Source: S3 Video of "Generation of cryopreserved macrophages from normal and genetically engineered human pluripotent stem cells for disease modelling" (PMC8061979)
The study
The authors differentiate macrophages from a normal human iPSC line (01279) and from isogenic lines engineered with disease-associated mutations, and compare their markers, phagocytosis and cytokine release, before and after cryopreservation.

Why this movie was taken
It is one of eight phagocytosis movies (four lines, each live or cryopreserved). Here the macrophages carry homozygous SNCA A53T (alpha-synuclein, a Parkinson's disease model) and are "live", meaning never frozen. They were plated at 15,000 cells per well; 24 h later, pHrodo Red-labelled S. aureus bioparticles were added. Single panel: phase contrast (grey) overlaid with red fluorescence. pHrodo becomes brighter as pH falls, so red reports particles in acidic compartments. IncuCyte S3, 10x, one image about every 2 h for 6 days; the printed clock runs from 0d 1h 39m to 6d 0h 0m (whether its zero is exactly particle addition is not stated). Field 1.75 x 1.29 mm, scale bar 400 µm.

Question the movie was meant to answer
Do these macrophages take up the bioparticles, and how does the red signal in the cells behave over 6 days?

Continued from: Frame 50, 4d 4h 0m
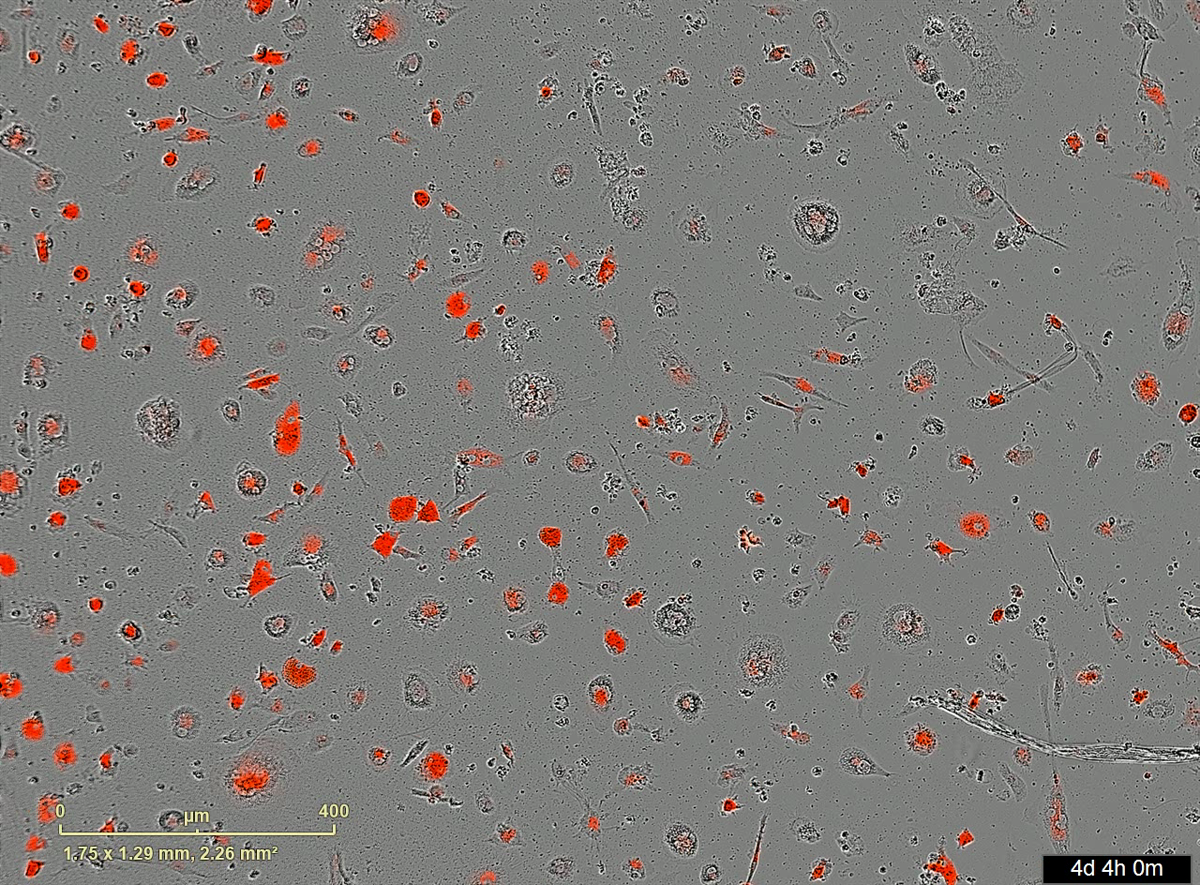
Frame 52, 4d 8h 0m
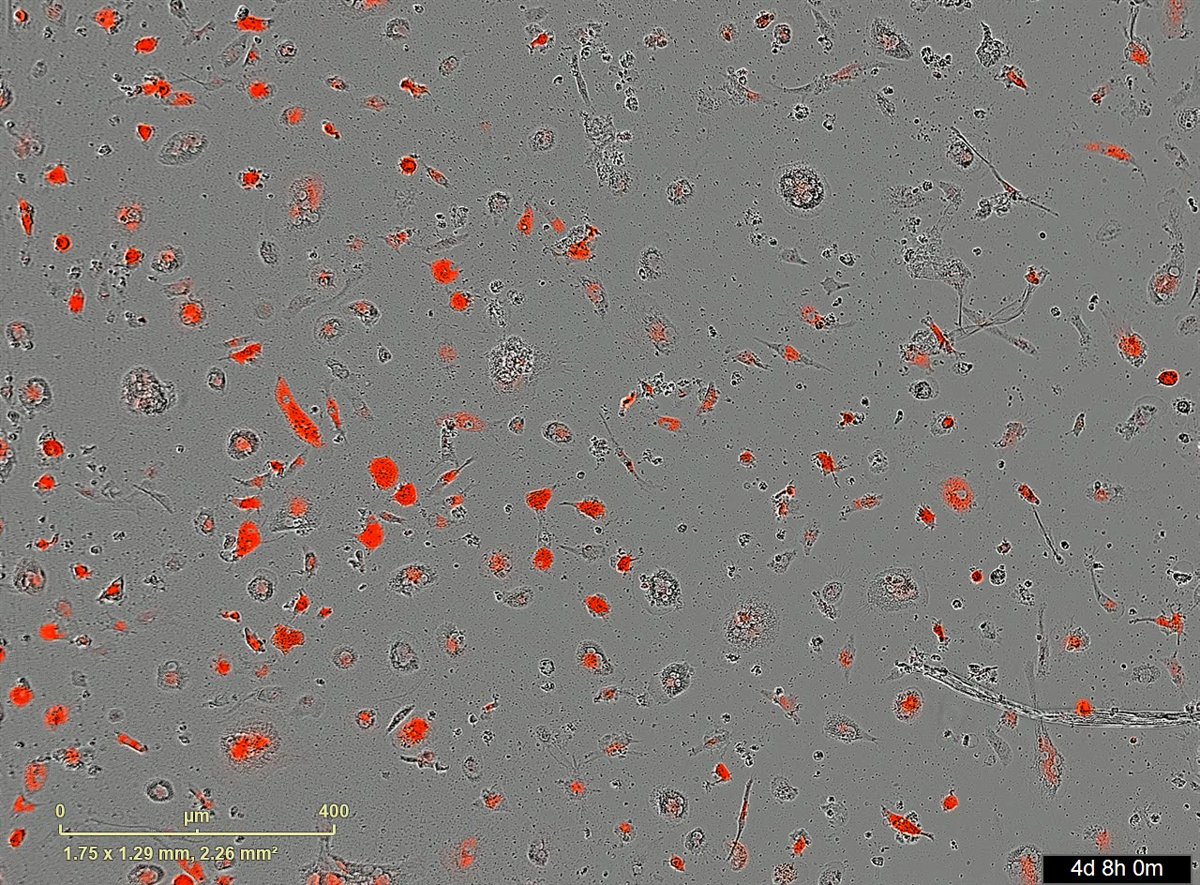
The macrophages still hold acidified cargo, with no clear population-wide change in pHrodo signal over these 4 h, while several loaded cells switch shape. The large teardrop-shaped cell stretches steadily into a slanted bar, from roughly 85 to 125 µm long. It narrows but stays bright around its unlabelled nucleus, probably because actin-driven extension draws out the body and its phagolysosomes follow.

In the bright trio, the two angular cells go the other way: the spiky one becomes an upright block, then a smooth teardrop, and its partner rounds up beside the largest cell. All three remain distinct. Lower down, the smooth bowl-shaped cell grows corners while its star-shaped neighbour slims into a spindle, so polarity is set cell by cell.

The loaded body on the long curved processes moves about 70 µm more, beyond the field shift, and now lies stretched against a granular, weakly labelled macrophage. The processes look straighter, which supports tension along them, although their ownership remains unclear. I see no widespread detachment.

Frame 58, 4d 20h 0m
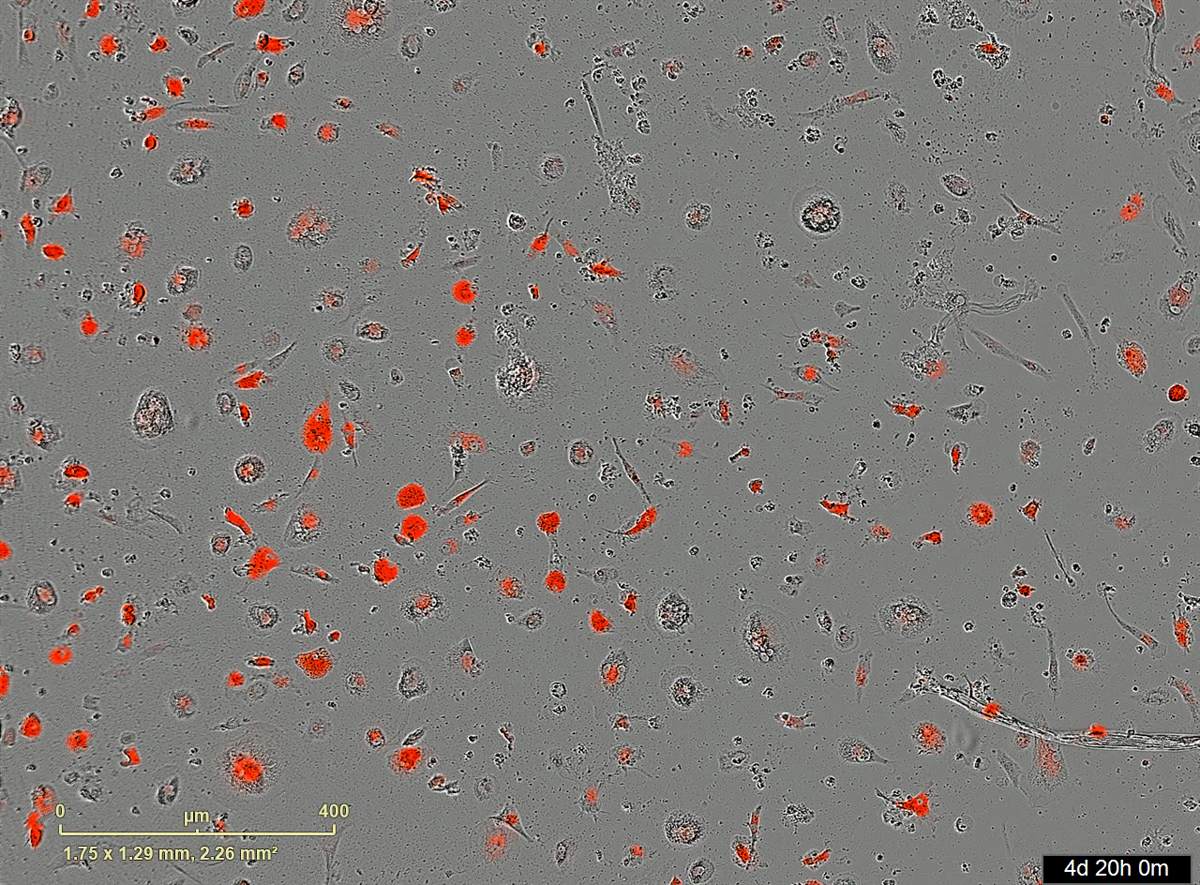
The labelled macrophages still hold acidified cargo near day five, but they are thinning out. Over these 12 h roughly a tenth fewer cells carry clear pHrodo signal, while the strongest cells stay bright. Gradual death or departure of loaded cells, or dimming of weak ones, could each contribute. The large slanted cell reverses its stretching: it shortens and broadens into an oval by 16h, then ends as a teardrop roughly 85 µm long. It stays bright, so actomyosin contraction probably gathers its load into a shorter body.

In the bright trio, one partner elongates obliquely around 12 to 14h and rounds up again. All three remain distinct. In a very large, flat cell below, two signal lobes give way to a bar-like mass and then a central one, perhaps through dynein-driven clustering of phagolysosomes, though an overlapping cell is possible.

The long, curved processes converge on a granular, largely unlabelled body, probably their owner. The loaded cell that lay stretched beside them crawls away and by 14 to 18h is drawing out another process roughly 150 µm long, which is gone by 20h once the cell has moved on. This supports tension between the two, with the loaded macrophage pulling on its neighbour. A large, granular cell has compacted with a brighter phase halo, fitting rounding or early detachment.

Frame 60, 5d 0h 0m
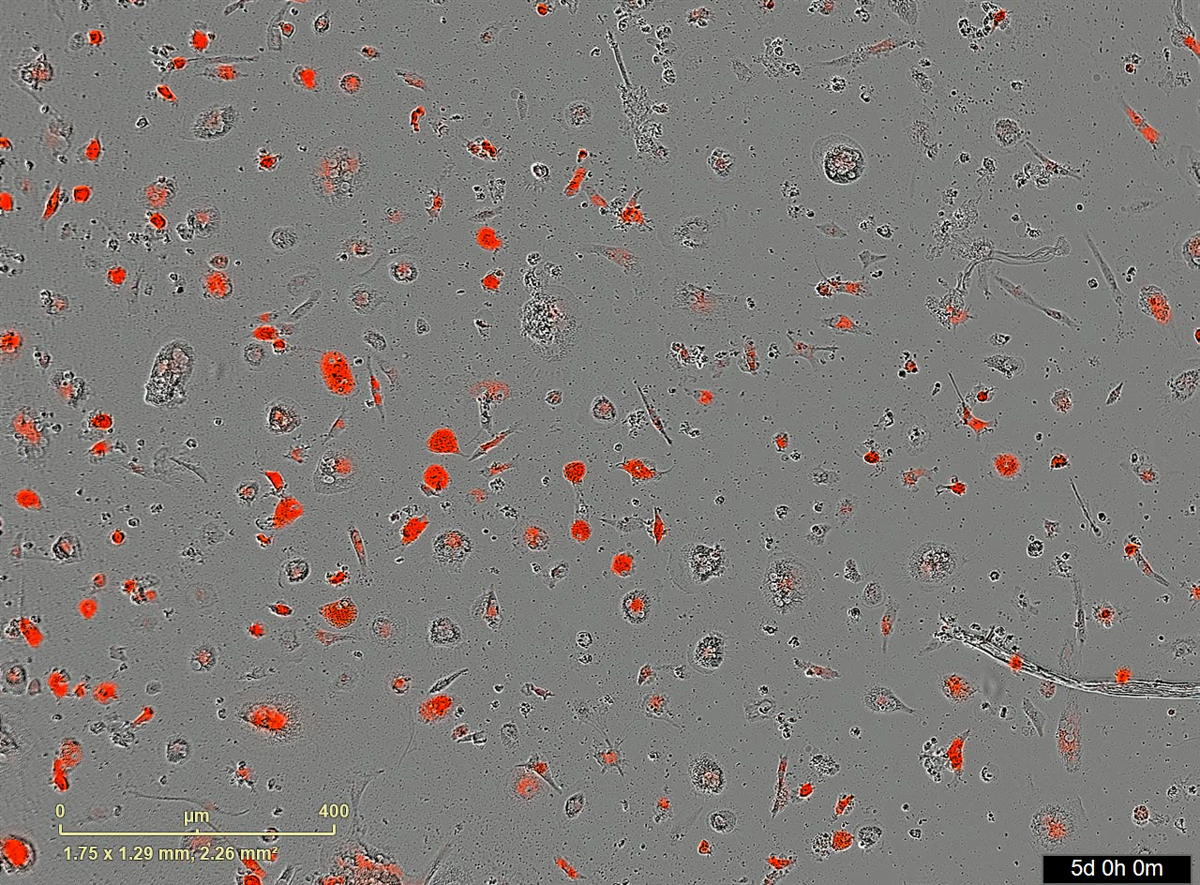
The macrophages still hold acidified cargo at day five, with no clear population-wide change in pHrodo signal over these 4 h. The large teardrop-shaped cell draws in its pointed end by 22h and becomes a compact oval, probably by actomyosin contraction, staying bright. In the trio, the outlying partner turns angular, then narrows into an oblique wedge; its partners remain distinct.

Another loaded cell leaves the foot of a long, thin process by 22h and turns spiky by 0h. The process stays behind, so it probably belongs to an unlabelled spindle cell.

In the very large, flat cell, the central signal becomes bar-like again as the cell elongates. If this is its own cargo, its clustering is reversible.

The rounded, haloed granular cell broadens into an oval at 22h, then rounds again, still attached. That weakens my early-detachment reading, and I see no widespread loss.

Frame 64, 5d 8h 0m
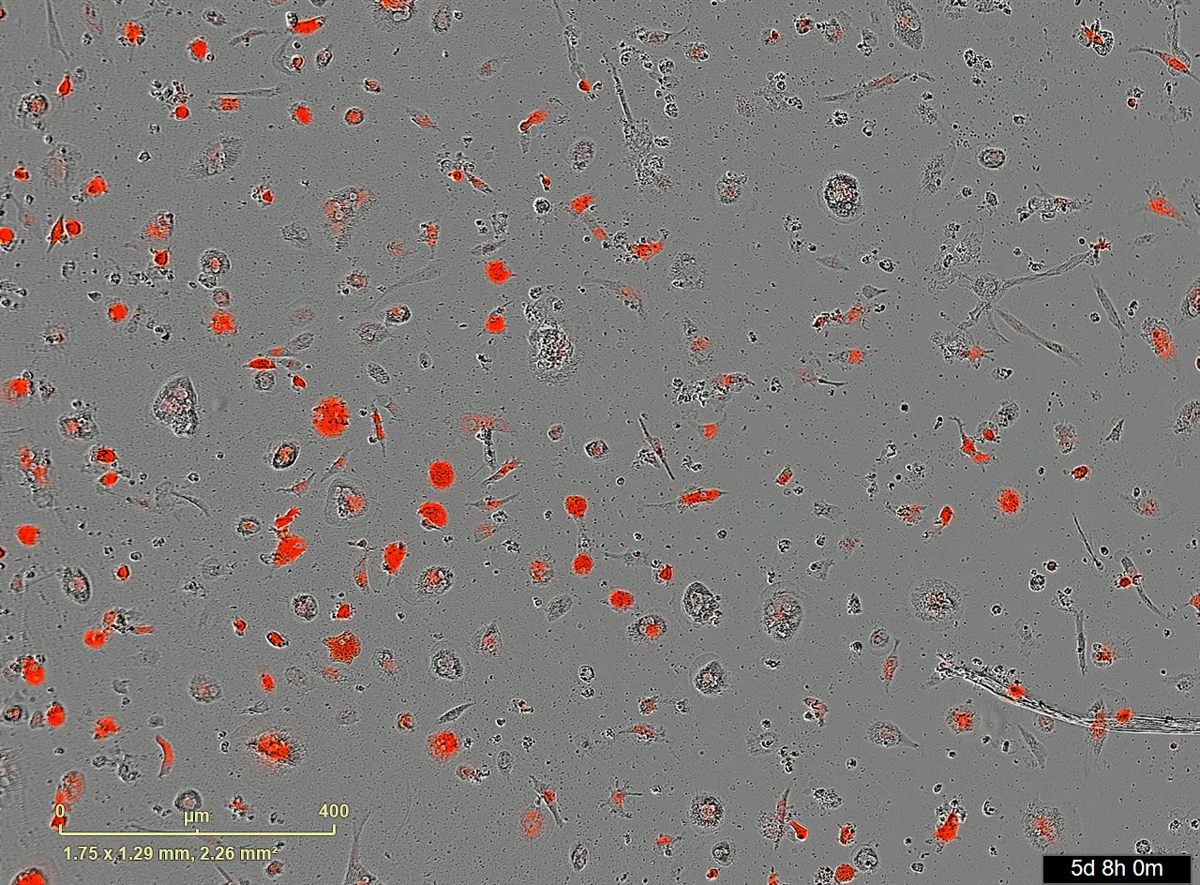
The macrophages still hold acidified cargo in the second half of the experiment's last day, with no clear population-wide change in pHrodo signal over these 8 h. Shape changes go in both directions. The large compact oval cell becomes nearly round, with a slightly ragged edge, and stays bright. A loaded, spread cell near the centre stretches into a spindle by 6h, from roughly 85 to 125 µm, while a bowl-shaped cell grows points around its margin. Local actin protrusion and adhesion probably set each outcome.

In the trio, the outlying wedge becomes an upright block at 4 to 6h, then a teardrop. All three remain distinct.

In the very large, flat cell, the signal takes on a slanted, dark-edged outline at 4h, then a central mass again. An overlapping loaded cell would explain that edge, weakening my reversible-clustering idea.

The long, curved processes still converge on their granular, largely unlabelled body. From 4h a small labelled cell sits at the tip of one of them, and by 8h that process has swung sideways and lengthened from roughly 110 to 160 µm. This again suggests that loaded macrophages tug on a neighbour's processes. I see no widespread detachment.

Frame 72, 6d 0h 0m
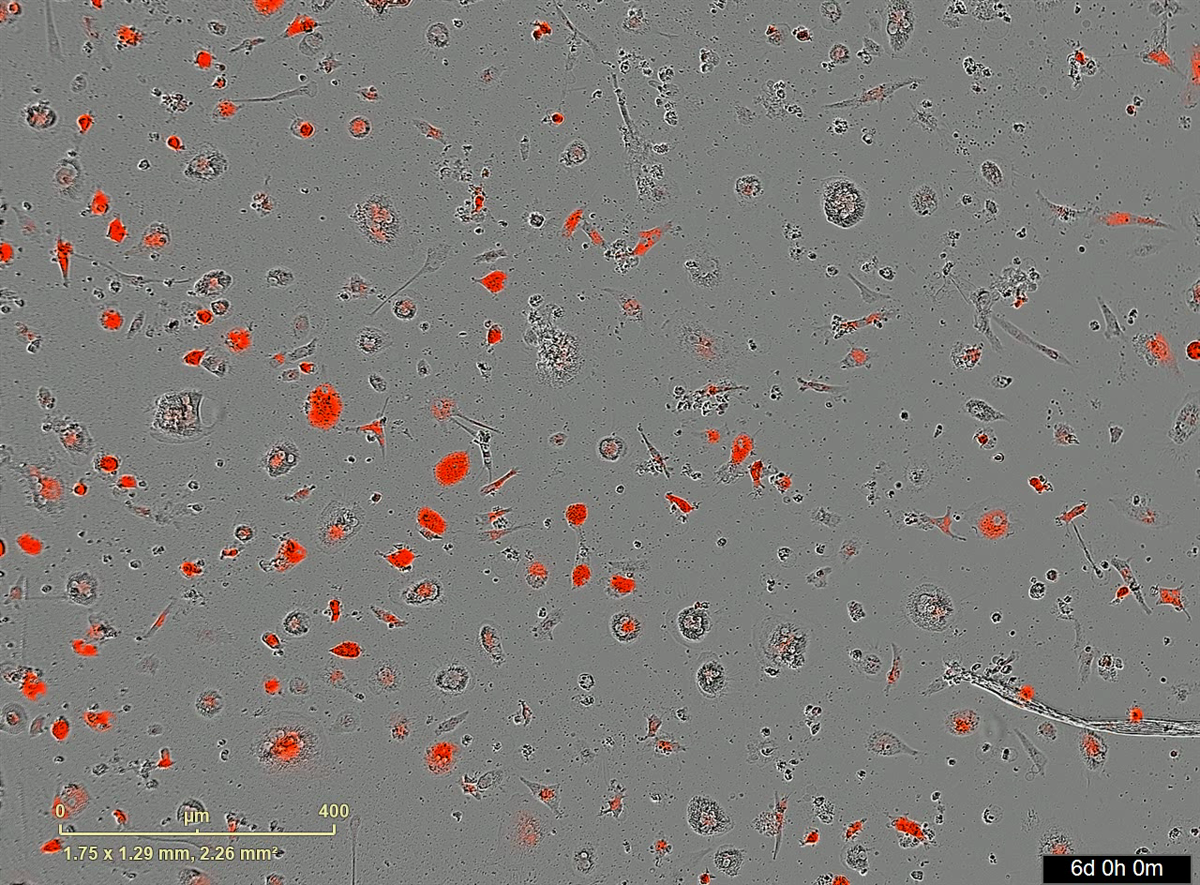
The macrophages that remain labelled finish the six days still holding acidified cargo, but fewer of them are left. The pHrodo signal drifts down slightly over these 16 h and ends about a fifth below its high point near two days, with roughly a third fewer clearly labelled cells. Their answer is early uptake, prolonged retention in many cells and slow attrition of the labelled population. Saturation could hide partial loss, and label persistence does not measure digestion. Without the isogenic control, neither retention nor decline can be assigned to A53T.

The cytoskeleton is still active. The large, nearly round cell becomes an upright oval by 18h and remains bright. The star-shaped cell below draws in most of its points and becomes lemon-shaped, probably keeping two opposed adhesions. The loaded spindle near the centre appears to crawl roughly 100 µm, ending broader around an unlabelled nucleus.

In the trio, the outlying teardrop turns spiky, while its two partners become ovals with a slightly wider gap, so days of repeated contact have ended without evident fusion. The large granular cell repeatedly changes outline yet stays attached. I see no wave of detachment, but the cells also cover about a quarter less of the surface than at the start, so I cannot say that the whole population tolerates this load.

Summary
These macrophages bind S. aureus particles, engulf them with actin-driven membrane, and acidify the phagosomes by proton pumping and lysosome fusion, which brightens pHrodo. Some cells already held signal at 1h 39m. The population then loaded quickly, most steeply between 2 and 4 h, reached about nine tenths of its highest signal by 12 h, and crept up to a broad high point between about 1d 8h and 2d 6h. After that the total signal fell slowly, by about a fifth at 6d 0h, and the number of clearly labelled cells by about a third. The cells left behind stayed bright: labelled bodies that could be linked from two days to the end kept a median of about 85% of their signal.

Actin and adhesions kept remodelling around this load: cells crawled and switched reversibly between round, spindle and star shapes, and rounding alone did not mean death. The bright trio repeatedly touched and parted without evident fusion. Loaded cells also pulled on the long processes of a granular neighbour.

The decline was too slow to stand out in single steps. I saw no wave of detachment, but one loaded cell collapsed and lost its signal at about 2d 0h, and cells covered about a quarter less surface at the end. Death, departure and dimming probably each contribute.

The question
The movie answers it largely. Uptake into acidic compartments is clear, and the signal moves with individual cells. The course is a rapid rise, slow completion over the first day and a third, long retention in many cells, and a gradual decline from the third day that reflects fewer labelled cells more than dimmer ones.

Saturation hides changes in the brightest cells, and signal cannot separate new uptake from acidity, digestion or fading. An uptake inhibitor control would strengthen the case. In the study's companion movies, cryopreserved A53T cells decline further, by about two fifths from peak, while live cells of the normal line are far more crowded, keep gaining small cells and end near their peak. Such different density prevents a fair test of A53T. In other iPSC-derived macrophages, A53T did not reduce particle uptake (PMC5567139).

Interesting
1. Some bright cells enlarge while labelled neighbours disappear. One cell followed throughout has a labelled area of roughly 1,000 µm² at 8 to 12 h, 1,550 at three days and 2,200 at the end, at similar brightness; the biggest trio member goes from about 730 to 1,670 µm² between 3d 6h and 6d 0h. Flattening could do this, but so could eating dying loaded neighbours, which concentrates cargo in other macrophages (PMC6571464). Confidence is high for size, low for cause. Test: membrane and nuclear labels, confocal volume, and mixing two differently labelled populations.

2. One loaded cell probably divided between 1d 4h and 1d 8h, leaving two similar bodies with nearly the same total area and signal; they stood apart by 1d 10h and later joined the trio. Macrophages share ingested particles between daughters in other work (PMC2535564). Confidence is moderate, because mitosis fell in a 4 h gap. Test: a histone reporter imaged every 5 to 10 minutes, plus EdU.

3. Smooth, often compact cells are commonly bright, whereas large granular or vacuole-filled cells stay mostly weak, and one lost most of its signal between one and four days. They may differ in maturation, receptors or acidification. The pattern is fairly certain, the cause unknown. Test: sort by signal, then measure receptors, particle load with a pH-insensitive label, and lysosomal pH.

